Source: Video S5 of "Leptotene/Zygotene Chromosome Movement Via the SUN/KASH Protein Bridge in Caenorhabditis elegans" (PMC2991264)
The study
The authors film the inner nuclear envelope protein SUN-1, tagged with GFP, in germline nuclei of living adult C. elegans hermaphrodites during early meiotic prophase (leptotene/zygotene, the "transition zone" of the gonad). They compare wild type with mutants in chromosome structure, synapsis, recombination and meiotic regulation.

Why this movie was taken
It is one of the mutants of the synaptonemal complex, htp-1(gk174). HTP-1 is a lateral element component on chromosome axes that also helps license synapsis. Only SUN-1::GFP is shown (white on black). SUN-1 lies in the nuclear envelope and gathers into bright aggregates taken to mark attached chromosome ends: small ones (foci) likely single ends, large ones (patches) likely several. Three enlarged, independent nuclei are shown side by side. Worms were immobilised in levamisole; stacks at 1 µm steps were taken every 5 s for 15 min and shown as maximum projections. This file has 90 frames, so its exact frame interval is uncertain. No clock is printed. Scale bar 2 µm (left panel).

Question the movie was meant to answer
How many SUN-1 aggregates are there in nuclei lacking HTP-1, and how do they behave over time in position, speed and contact with each other?

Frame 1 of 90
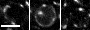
These germline nuclei are in early meiotic prophase, when each chromosome must find its homologue. SUN-1 spans the inner nuclear membrane and binds the KASH protein ZYG-12 in the outer membrane. From other work, this bridge links chromosome pairing centres to dynein and microtubules in the cytoplasm, so attached ends can be pulled along the envelope, meet and be tested as partners. SUN-1::GFP gathers where ends are attached: small foci probably mark single ends, larger patches several. HTP-1 sits on the chromosome axes, and in published htp-1 mutants synaptonemal complex forms between non-homologous chromosomes. The movie asks whether ends still gather, travel and meet without this axis component.

At this moment SUN-1 is unevenly distributed in all three nuclei, so aggregates still form without HTP-1. The left nucleus has an elongated patch along one side of its envelope, perhaps several ends grouped together. The middle nucleus keeps a diffuse SUN-1 pool around its whole rim, with a bright aggregate on its upper or lower face (inside the outline only because of projection) and others at the rim. The right nucleus shows separate aggregates and little rim, though some peripheral ones may belong to neighbouring nuclei. Motion cannot yet be judged.

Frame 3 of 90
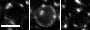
The attached chromosome ends are mobile without HTP-1, and SUN-1 patches change shape as they travel. In the left nucleus, the patch stretched along the envelope pulls in its trailing end and shortens into a block, still with two lobes, about 0.4 µm further round, mostly in the second step. The aggregate across from it barely moves, so this is not rotation or drift of the whole nucleus. Several grouped ends are probably being drawn together by dynein on cytoplasmic microtubules, although a tilt of the patch toward the viewer could also make it look shorter.

In the middle nucleus, the aggregate on the face shifts slightly one way, then back past its start while elongating. A rim aggregate slides about 0.3 µm along the envelope, while the outline stays in place. The brightest aggregate in the right nucleus moves steadily by about 0.25 µm as a lower one stays put. Ends therefore move individually, but no separate aggregates clearly fuse or split yet.

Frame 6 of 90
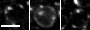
A SUN-1 patch compacts and then divides, so grouped chromosome ends can meet and part again without HTP-1. In the left nucleus, the two-lobed patch draws into one intense spot at frame 4, then resolves by frame 5 into a bright aggregate and a dimmer one about 0.5 µm further along the envelope. By frame 6 the bridge between them has faded, though the gap has hardly widened. The patch therefore probably held several ends, pulled apart when linked motors drew them in different directions. Two aggregates briefly overlapping in projection could look similar.

In the middle nucleus, two rim aggregates slide about 0.2 µm in opposite directions round the envelope, more than its slight drift explains, so rotation cannot account for both. The aggregate on its face keeps changing shape. The brightest aggregate in the right nucleus, mobile earlier, now nearly stalls, so movement is intermittent.

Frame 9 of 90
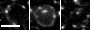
Chromosome ends keep meeting and parting without HTP-1. In the left nucleus, the two aggregates that had just separated rejoin as one bar by frame 7, leaving a small dim focus beside it. They stay joined through frame 8, then resolve again by frame 9 about 0.5 µm apart. The brighter member now lies where the dimmer one was, so some ends probably changed groups, although axial movement between widely spaced optical sections could also redistribute the brightness. The earlier split was therefore temporary, and such a brief contact need not mean pairing.

In the middle nucleus, the patch on the face advances about 0.4 µm with a short reversal, approaching a rim aggregate through frame 8 and then moving away without merging. The rim aggregate on the opposite side jumps about 0.25 µm and then eases back, as if opposing motors compete.

In the right nucleus, the main aggregate dims and stretches through frame 8, then partly recompacts. Its SUN-1 may be spreading along the envelope, but movement in depth could also dim it.

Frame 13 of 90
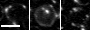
SUN-1 patches without HTP-1 make and stretch contacts repeatedly, and the envelope itself now appears to be under load. In the middle nucleus, the face patch lunges back about 0.4 µm toward the upper rim aggregate by frame 11, then reverses and moves away by a similar distance. By frame 12 the two are continuous, and by frame 13 the smaller one has left the rim and trails behind on a thin bridge. This looks like a tethered pair being pulled, though overlap of different depths could mimic a bridge. A second aggregate, further round the upper rim, sharpens at its place.

On the opposite side, a rim aggregate shifts outward about 0.25 µm in one step and the rim follows it into a corner that persists. Dynein pulling on attached ends probably deforms the membrane there, although a neighbouring nucleus's signal touches this spot.

In the left nucleus, the pair rejoins as a bar through frames 11–12, then compacts into two unequal spots. The main aggregate of the right nucleus resumes steady travel, about 0.5 µm, of which roughly 0.15 µm is shared by the aggregates around it, and it brightens again, so its earlier dimming was reversible.

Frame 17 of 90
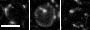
The paired ends in the middle nucleus recoil and its envelope rounds up again, as expected if the link between the aggregates and the membrane under them yield elastically. The large face patch reverses about 0.25 µm toward its trailing partner in one step. The two lie side by side at frame 15 and form one bar at frame 16, from which a thin tail extends at frame 17. Keeping contact through a reversal favours a real tether over chance overlap, but recoil alone cannot prove stored tension, because a change in motor pull would look the same.

The corner at the opposite rim rounds off as its aggregate moves inward about 0.2 µm, so it lasted only briefly. Meanwhile the second upper rim aggregate, separate from the tethered partner, slides outward and round by about 0.4 µm, drawing the rim into a peak that has partly eased by frame 17. Dynein load probably shifts from site to site.

In the left nucleus, the brighter patch spreads along the envelope toward a dim focus. The right nucleus's main aggregate hesitates, then advances about 0.4 µm and compacts, perhaps absorbing a small focus ahead of it.

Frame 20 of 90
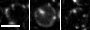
The tethered pair in the middle nucleus closes up, so for now the link leads to regrouping rather than release. At frame 18 the large patch and its smaller partner are two lobes joined by a narrow neck. The neck fills by frame 19, and by frame 20 they form one compact oval, the large patch having moved about 0.3 µm back toward the partner. Dynein pull on the two has probably slackened or aligned, though frame 20 is softer and could hide two lobes. The rim aggregate opposite slides about 0.25 µm and largely returns within one step, while the upper one stays at its peak in the rim.

In the left nucleus, the smaller aggregate jumps about 0.4 µm away from the long patch in a single step, then settles against the dim focus. The patch stays behind, so that earlier partnership has loosened and the focus may be changing partners.

In the right nucleus, the main aggregate turns round and retraces about 0.35 µm of the path it had just run, leaving a dim lobe behind by frame 20. The two lower aggregates shift partly the same way, so nuclear movement contributes. The first of them, a bar, draws into a round focus.

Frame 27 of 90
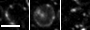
The regrouping in the middle nucleus proves temporary, so closing up does not commit the two groups to each other. Through frame 23 the pair stays one patch that keeps changing shape, then it stretches, forms two lobes by frame 26 and ends about 0.5 µm apart, joined only faintly. Opposed dynein pull probably reopened it. Both lobes dim, but the opposite rim aggregate dims and the rim softens at the same time, so a shift in depth explains this better than dispersal of SUN-1. Meanwhile the upper rim aggregate lies flatter along the membrane, and the peak it held mostly relaxes.

In the left nucleus, the bright part of the long patch slides about 0.5 µm along the envelope, away from its former partner, and a thin SUN-1 trail reaches toward the aggregate beyond. Ends are probably switching neighbours.

In the right nucleus, two lower aggregates touch around frames 22–23 and part by frame 25. The main aggregate makes little net progress before drawing in its dim lobe. Contacts form readily but often fail to last. Wild-type aggregates also fuse and split often (PMC3649994), so such brevity need not come from losing HTP-1.

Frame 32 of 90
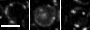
The tethered pair in the middle nucleus comes apart more completely than before, so even a contact that survived repeated stretching can give way without HTP-1. The two lobes blur back into one patch at frame 29, the smaller pulls free at frame 30, and by frame 31 no bridge remains. By frame 32 they lie about 0.65 µm apart, while the rim aggregate opposite barely moves. Either the link between the ends failed or it became too thin to detect. The large patch then dims and spreads, perhaps by dispersal of SUN-1 or movement in depth.

In the right nucleus the opposite happens: the two lower aggregates that had parted meet again at frame 31 and form one bright, compact bar by frame 32, so failed contacts can be retried.

In the left nucleus the long patch reverses by about 0.4 µm toward its former partner, mostly in one step. It reaches, and perhaps absorbs, a dim focus that had appeared between them, which again suggests exchange of ends between groups.

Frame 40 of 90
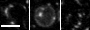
The main aggregate of the right nucleus breaks into a fast run, so ends that had barely progressed can still be pulled hard without HTP-1. It creeps until frame 37, then covers about 0.65 µm by frame 40, stretching along its path and ending near a smaller aggregate. A dim focus separates and moves the opposite way, ending about 1 µm behind. This probably reflects opposed dynein pull dividing a mixed group, and the main aggregate loses about a third of its brightness as it happens. The lower bar also opens into two foci about 0.45 µm apart, so its renewed contact failed.

In the middle nucleus, the large patch runs about 0.55 µm across the face in two steps and meets its separated partner again by frame 33. They form a rod by frame 37 and part to about 0.65 µm by frame 39. The earlier separation was therefore not final, and the large patch's dimming was reversible. The upper rim aggregate slides about 0.35 µm one way, then back and outward, drawing the rim into a peak at frame 39.

In the left nucleus, the trail toward the lower aggregate fades, suggesting that this connection is lost or too thin to detect.

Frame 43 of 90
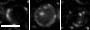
The left nucleus probably gathers its chromosome ends into a larger group. The aggregate that sat beside the long patch disappears from its place within one step, as a second bright lobe appears within the patch by frame 41. This suggests a dynein-driven jump of about 0.6 µm into contact. The combined SUN-1 signal of the two stays about the same across that step, which favours joining over loss in depth. The nucleus also shifts about 0.2 µm over these frames, shared by the aggregate across from the arc, so which lobe is the newcomer is unsure. The two lobes stay distinct through frame 43 within one continuous arc, so they are neighbours rather than fully merged.

In the middle nucleus, the smaller member of the old tethered pair moves about 0.3 µm toward the upper rim aggregate and nearly touches it at frame 42, so it may be changing partners. The rim peak is sharpest at frame 41, then rounds off, as if the load slackened. The face patch dims and broadens.

In the right nucleus, the fast run has ended: the main aggregate stays close to its neighbour. Their slight shift is shared by other aggregates, so it probably reflects nuclear movement. A lower focus dims abruptly, perhaps by moving in depth.

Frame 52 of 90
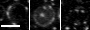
Without HTP-1, chromosome ends keep revising their contacts. In the middle nucleus, the smaller member of the old tethered pair joins the upper rim aggregate as one two-lobed body at frames 45–46. They then separate to about 0.6 µm by frame 52, so this apparent new partnership also proves brief. The face patch barely moves, but the opposite rim aggregate slides about 0.3 µm and spreads along the membrane.

In the right nucleus, the main aggregate leaves the neighbour its fast run had brought it to. It backs off about 0.5 µm toward the focus it had earlier shed, stretching into a bar, probably as dynein pull changes direction. A lower focus fades as a bright one appears about 0.6 µm away by frame 49. A faint spot midway at frame 48 makes a run along the envelope plausible, although neighbouring nuclei's signals also appear then, so a depth shift could contribute.

In the left nucleus, the arc stretches abruptly. Its two end lobes go from about 0.65 µm apart to about 1.1 µm at frame 48, with a small focus between them, then close to about 0.7 µm by frame 52. The larger group is therefore flexible and loosely held, and probably contains at least three parts.

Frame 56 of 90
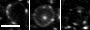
The chromosome ends in the right nucleus reverse their last separation. The main aggregate and the neighbour it had left (about 0.6 µm apart) close to half that distance in one step, overlap by frame 54, and form one hazy spot by frame 56. That spot is dimmer than the pair, so SUN-1 is probably spreading or leaving the sampled depth, and true merging is uncertain.

In the middle nucleus, the face patch, nearly stationary before, runs about 0.4 µm toward the opposite rim aggregate, mostly after frame 54. It becomes compact and intense while that rim aggregate, previously spread along the membrane, also draws into a spot at a corner of the envelope. SUN-1 therefore regathers, and dynein load may again deform the membrane. The former tethered partner stays near the upper rim and dims.

In the left nucleus, the arc shifts one way while the aggregate across from it drops about 0.25 µm in one step. Partial rotation could explain both, but the lowest aggregate hardly follows.

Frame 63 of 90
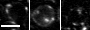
The former tethered partner in the middle nucleus breaks into a fast run, so an end that had lingered near the upper rim can still be pulled hard without HTP-1. It stretches along its coming path at frame 59, lies about 0.5 µm further across the face by frame 61, then slows. Dynein has probably pulled it away from both earlier contacts. The face patch also elongates, then recompacts about 0.3 µm nearer the opposite rim aggregate, but a gap of roughly 0.6 µm remains.

In the right nucleus, the hazy spot spreads into a cluster about 0.8 µm wide, then tightens and resolves into two foci by frame 63. The earlier overlap was therefore probably not a lasting merger; SUN-1 may disperse and regather, though tilting could contribute.

In the left nucleus, the aggregate across from the arc climbs back about 0.25 µm while the arc stays in place, so this return is not whole-nucleus rotation. The arc's upper lobe compacts.

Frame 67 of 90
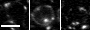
The left nucleus draws its loose arc into a tighter group. The arc's lower lobe travels about 0.6 µm along the envelope into contact with the nearly stationary upper lobe. They touch by frame 65 and stay together as a two-lobed body through frame 67, leaving a dim focus behind. The lowest aggregate shifts about 0.35 µm at frame 65 in the same rotational sense, but the aggregate across the nucleus moves the opposite way. Dynein pull on separate ends therefore explains this better than whole-nucleus rotation.

In the right nucleus, one lower focus jumps about 0.3 µm toward the other, halving their gap, yet both remain resolved. The upper pair blurs into haze, then regathers as a bar about 0.3 µm away, perhaps by SUN-1 redistribution or movement in depth.

In the middle nucleus, the former tethered partner moves about 0.3 µm and now lies near the rim, while the face patch compacts without joining the opposite aggregate. The bright spot appearing outside the envelope probably belongs to a neighbouring nucleus.

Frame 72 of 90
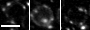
Two groups that had just drawn together come apart again, so close approach alone does not hold these chromosome ends together. In the right nucleus, the lower foci stay about 0.4 µm apart until one jumps nearly 0.5 µm along the envelope at frame 69, while the other stays in place. Only later does the second focus move the opposite way, trailing a faint SUN-1 strand at frame 71. By frame 72 they are about 1 µm apart and the strand has largely faded. Dynein probably pulls the two ends independently. The upper bar also resolves into a long patch and a small focus, so it probably held at least two ends.

In the left nucleus, the two-lobed group stretches at frame 69 and opens to nearly 0.8 µm. The travelling lobe retreats much of the way it came while its partner barely moves, so the gathering was brief.

In the middle nucleus, the upper rim aggregate slides about 0.4 µm and the former tethered partner about 0.35 µm, both in the same sense round the envelope. The nucleus drifts about 0.1 µm, and some turning could contribute. The face patch and opposite rim aggregate nearly stall without meeting, so whole-nucleus rotation does not explain it all.

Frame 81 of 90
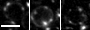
The attached ends keep approaching without committing. In the left nucleus the two lobes of the former group, nearly 0.8 µm apart, close to about 0.45 µm and touch by frame 77, then reopen by frame 78 to about 0.6 µm. As they touch, the aggregate across the nucleus slides about 0.3 µm along the envelope while the lowest one stays put, so whole-nucleus rotation does not explain it.

In the middle nucleus the face patch moves about 0.25 µm toward the nearby rim and brightens, mostly by frame 77. SUN-1 is probably concentrating there, or the patch has moved into better focus. The opposite rim aggregate stretches toward the patch at frame 77 and trails a thin strand toward it afterward, perhaps a tether, but the two stay about 0.65 µm apart.

In the right nucleus one lower focus withdraws about 0.3 µm, then swings back about 0.4 µm, still far from its former neighbour, as if opposing pulls alternate. The small focus beside the upper patch fades, by dispersal or movement in depth.

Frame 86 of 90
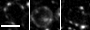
The chromosome ends keep retrying contacts that failed without HTP-1. In the right nucleus, the lower focus near the bright neighbouring signal stays put until frame 85. It then jumps about 0.45 µm toward its former partner in one step, reducing their gap from about 1 to 0.6 µm while the partner holds still. Dynein has probably pulled just one end. A small focus stands beside the upper patch again, about 0.3 µm from where the earlier one faded, so it may be the same end returning, and that patch compacts.

In the middle nucleus, the face patch moves across the envelope and then toward the rim aggregate, nearly meeting it at frame 86. It becomes dim and broad as haze spreads over the nucleus; SUN-1 may disperse, but a neighbouring aggregate dims too, so a focus change is possible. The rim aggregate's strand does not follow the patch, which weakens the reading of it as a tether; it may be SUN-1 spread along the membrane.

In the left nucleus, the aggregate opposite the pair slides about 0.2 µm and lengthens, while the pair stays resolved.

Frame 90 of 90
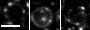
The last contact attempts fail too, so ends in these nuclei keep moving and meeting without a clear lasting merger. In the middle nucleus, the face patch touches the rim aggregate at frame 87, then recoils about 0.3 µm in one step and ends roughly 0.7 µm away. It becomes compact again as the haze clears, so its earlier dimming was reversible. The focus on the upper face, probably the former tethered partner, waits until frame 88 and then runs about 0.5 µm, mostly in the last step.

In the right nucleus, the lower foci stay about 0.6 µm apart, then one retreats and the other follows in the opposite direction, reopening the gap to about 1 µm.

In the left nucleus, the aggregate opposite the pair stalls, then jumps nearly 0.5 µm and compacts. The lowest aggregate shifts in the same rotational sense, but the pair hardly does, favouring local dynein pull. Force transmission thus appears to survive loss of HTP-1; SUN-1 alone cannot show whether any contact joined homologues.

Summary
SUN-1 and ZYG-12 bridge the nuclear envelope, and in other work they link chromosome ends to cytoplasmic dynein. Without HTP-1, SUN-1 still gathers into aggregates and these stay mobile to the last frame. Ninety frames span about 7.5 min at 5 s per frame, or 15 min if alternate time points were kept.

Aggregates mostly creep or pause and occasionally run, often independently of others on the same envelope. In the left nucleus, a patch splits and rejoins (frames 4–9); an arc stretches to 1.1 µm (48); later a two-lobed group gathers at frames 65–67, opens by 72 and touches again at 77. In the middle nucleus, a bridged pair recoils and regroups (13–20), parts by 31, meets again at 33–37, and parts by 39. One member then briefly contacts the upper rim aggregate (45–46). In the right nucleus, the main aggregate runs about 0.65 µm (37–40), and its partner contacts reverse. Dynein probably supplies the force for the runs, but it was not imaged, and small back-and-forth steps could be diffusive.

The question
The movie answers partly. Usually about three to five aggregates are resolved per nucleus (frames 1, 40, 67, 90), a mix of foci and larger patches. Projection, dim foci and neighbouring nuclei make exact counts unsafe, especially on the right. The brightest aggregates typically shift only about 0.07 µm between frames. Runs reach 0.2–0.5 µm per frame, or about 0.04–0.1 µm/s at 5 s per frame and half that at 10 s. In the paper's wild-type movie, also 90 frames, the same measure gives about 0.24 µm per frame, roughly three times more. These htp-1 nuclei therefore look slower than wild type, yet clearly livelier than the movement-defective SUN-1(G311V) nuclei. This rests on three nuclei per movie, and equal frame intervals and stages are assumed. Published wild-type aggregates average about 125 nm/s (PMC6823321).

Contacts are frequent, but most of those followed reopen (frames 4–9, 20–31, 65–72, 87–90). No lasting merger is clear. Wild-type aggregates also fuse and split often (PMC3649994), so reopening cannot be assigned to HTP-1 loss, and SUN-1 cannot identify homologues.

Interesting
1. Slower ends may reflect premature synapsis rather than weak attachment. Other work shows non-homologous synapsis without HTP-1 (PMC10132761), which could restrain chromosomes. In the paper's htp-1; syp-1(RNAi) movie, where synapsis is blocked, the aggregate pattern changes at least as fast between frames as in wild type. Confidence is low to moderate, because stage and frame interval may differ. Tracking both genotypes at matched gonad positions, with a synaptonemal complex marker, would test this.

2. Separating aggregates keep a thin SUN-1 bridge and recoil (middle nucleus, frames 13–20). Ends may be elastically linked. Similar thin SUN-1 threads join patches in the wild-type movie, so this is not special to the mutant. Confidence is moderate, since overlap could mimic a bridge. Faster volumetric imaging with labelled pairing-centre proteins, and laser cutting of the bridge, would test this.

3. The envelope of the middle nucleus forms transient corners or peaks at rim aggregates, about 0.15–0.2 µm beyond a smooth outline (frames 12–16 and 38–42). Local motor load may deform the membrane. Confidence is moderate for the upper peak and lower for the side corner, where neighbouring signal touches. Imaging an independent membrane or lamin marker while depleting dynein would show whether the peaks need force.

4. The middle nucleus keeps a diffuse SUN-1 rim from frame 1 to 90, about three times brighter than the faint rim of the other two. It may differ in meiotic stage or SUN-1 recruitment, but depth and display scaling are unknown. Staining for phosphorylated SUN-1 would test stage.

